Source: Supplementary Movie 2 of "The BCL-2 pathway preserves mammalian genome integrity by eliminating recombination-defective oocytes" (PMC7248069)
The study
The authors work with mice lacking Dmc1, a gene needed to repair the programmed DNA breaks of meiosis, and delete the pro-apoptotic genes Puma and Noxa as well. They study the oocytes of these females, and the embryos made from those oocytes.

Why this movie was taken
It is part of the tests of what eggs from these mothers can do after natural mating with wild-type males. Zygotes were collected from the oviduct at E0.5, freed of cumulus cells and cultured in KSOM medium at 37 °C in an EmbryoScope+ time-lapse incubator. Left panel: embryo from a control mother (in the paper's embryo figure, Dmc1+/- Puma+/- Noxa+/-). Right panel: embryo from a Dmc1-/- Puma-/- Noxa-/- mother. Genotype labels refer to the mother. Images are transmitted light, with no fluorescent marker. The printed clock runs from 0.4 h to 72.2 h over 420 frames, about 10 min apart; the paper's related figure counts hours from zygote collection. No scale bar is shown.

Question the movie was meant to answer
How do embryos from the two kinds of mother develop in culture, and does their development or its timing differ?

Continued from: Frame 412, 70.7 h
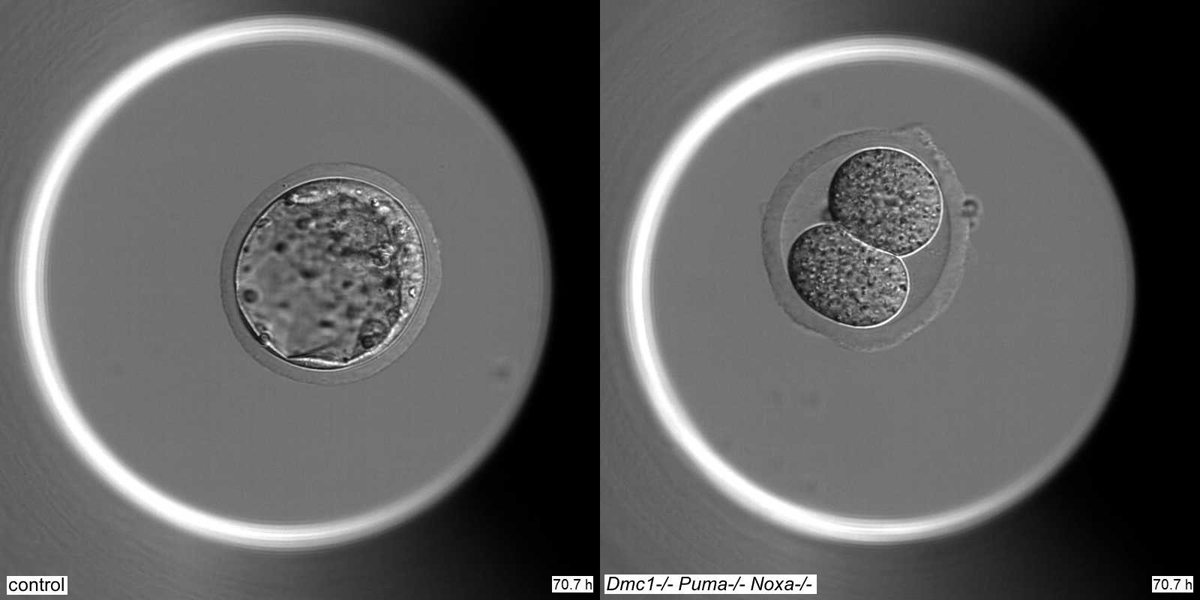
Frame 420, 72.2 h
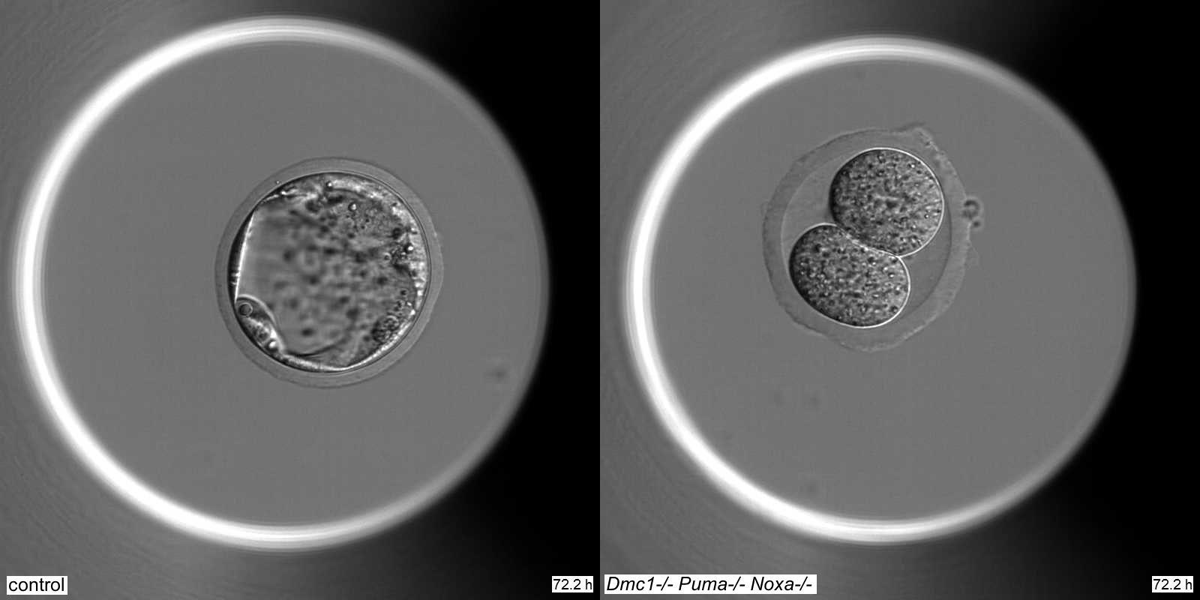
The control blastocyst keeps expanding while a cell in its outer wall, probably mural trophectoderm, rounds up, most likely for mitosis. That cell is thin until about 71.2 h, thickens by 71.5 h, domes into the cavity by 71.9 h, then lengthens again by 72.2 h. Cortical tension could drive this rounding; no furrow is resolved, so early division, wall contraction or a slight roll remain possible. The neighbouring wall straightens from a curve into a taut chord, as if pulled between anchored junctions. The embryo still gains about 5% in diameter and the zona nearly 4%, so the epithelium seems to stay sealed. Since the clear cavity at 68.3 h the embryo has widened by about 15%, roughly half as much volume again. Hatching has not begun.

The embryo from the mutant mother ends as two smooth, intact blastomeres about 62 h after they formed. One has become rounder and some 6-7% narrower in mean diameter since the first day, a slow loss rather than the quick shrinkage of a dying cell. The embryo cleaved late, then apparently arrested without overt death. Unbalanced maternal chromosomes or DNA damage fit this outcome, but neither is visible, and one pair cannot separate maternal genotype from chance.

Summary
A mouse embryo starts on products stored in the egg, activates its own genome mainly at the two-cell stage, then divides without growth until its outer cells become a fluid-pumping epithelium. The control probably enters mitosis near 2.2 h, cleaves at 3.6-3.8 h, reaches four cells by 25.7 h, and starts a third round at 37.8-38.0 h, after a far shorter cycle. It compacts from about 43 h, loosens and recompacts twice, probably around further divisions, and has a clear cavity by 68.3 h. The blastocyst then widens by about 15% and stretches its zona without hatching, as expected if the trophectoderm pumps ions and tight junctions hold the fluid.

The egg from the mutant mother first shrinks from a probably swollen state, probably enters mitosis near 8 h, and cleaves at 9.9-10.1 h into two similar blastomeres. They never divide again, yet remain intact to 72.2 h, about 62 h later. Cytokinesis therefore worked once and the membranes held, but cell-cycle progression stopped. Chromosome content, DNA damage and genome activation are not visible.

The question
For this pair, both development and timing differ. The embryo from the mutant mother cleaves about six hours later (one cell at 5.0 h, beside a two-cell control), then stays at two cells while the control is at four (28.2 h), compacting (47.9 h) and a blastocyst (72.2 h). Late fertilisation could explain the first gap, but not a second cycle unfinished after 62 h when the control's took 21-22 h. The movie answers the question clearly for these two embryos and only partly for the two kinds of mother: one embryo each cannot give a frequency, exclude parthenogenesis or handling damage, or identify the cause. The paper's oocyte movie (Supplementary Movie 1) makes unbalanced chromosomes plausible: both mutant oocytes scatter their chromosomes along a long spindle, and one pulls them into three masses, while the control aligns and splits them evenly. In another mouse mutant, lacking maternal SMC3, unrepaired damage and missegregation at the first cleavage led to two-cell arrest (PMC8722392).

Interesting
First, the arrested blastomeres stay intact while their vesicles coarsen, and by 72.2 h one is rounder, indents its sister and is about 6-7% narrower than on the first day. Organelles may cluster, water or cytoplasm may slowly be lost, and cortical tension may diverge during arrest. The coarsening is fairly clear, but the tension difference is a guess. Mitochondrial and lipid dyes, micropipette tension measurements, and EU labelling with γH2AX staining would test organelle state, mechanics, transcription and DNA damage.

Second, the late first cleavage is mostly late entry, not slow mitosis. In both embryos the centre clears of vesicles before cleavage, from about 2.2 h in the control and 8 h in the other, leaving about 1.5 and 2 h of probable mitosis, near the known 1.6-1.9 h from nuclear envelope breakdown to anaphase (PMC5575289). So the six-hour gap lies in fertilisation time or the first interphase, and at most a short checkpoint delay need be added. Confidence is moderate, because no nuclear envelope or chromosome is seen. Timed in vitro fertilisation, EdU labelling and live H2B imaging would separate late fertilisation from slow replication or a G2 hold.

Third, the control loosens and recompacts at 48-52.7 h and 57.7-63.6 h. Mitotic rounding may repeatedly weaken adhesion. Confidence is moderate, as furrows are hidden. Imaging nuclei with E-cadherin and myosin, with and without blocked mitotic entry, would test it.

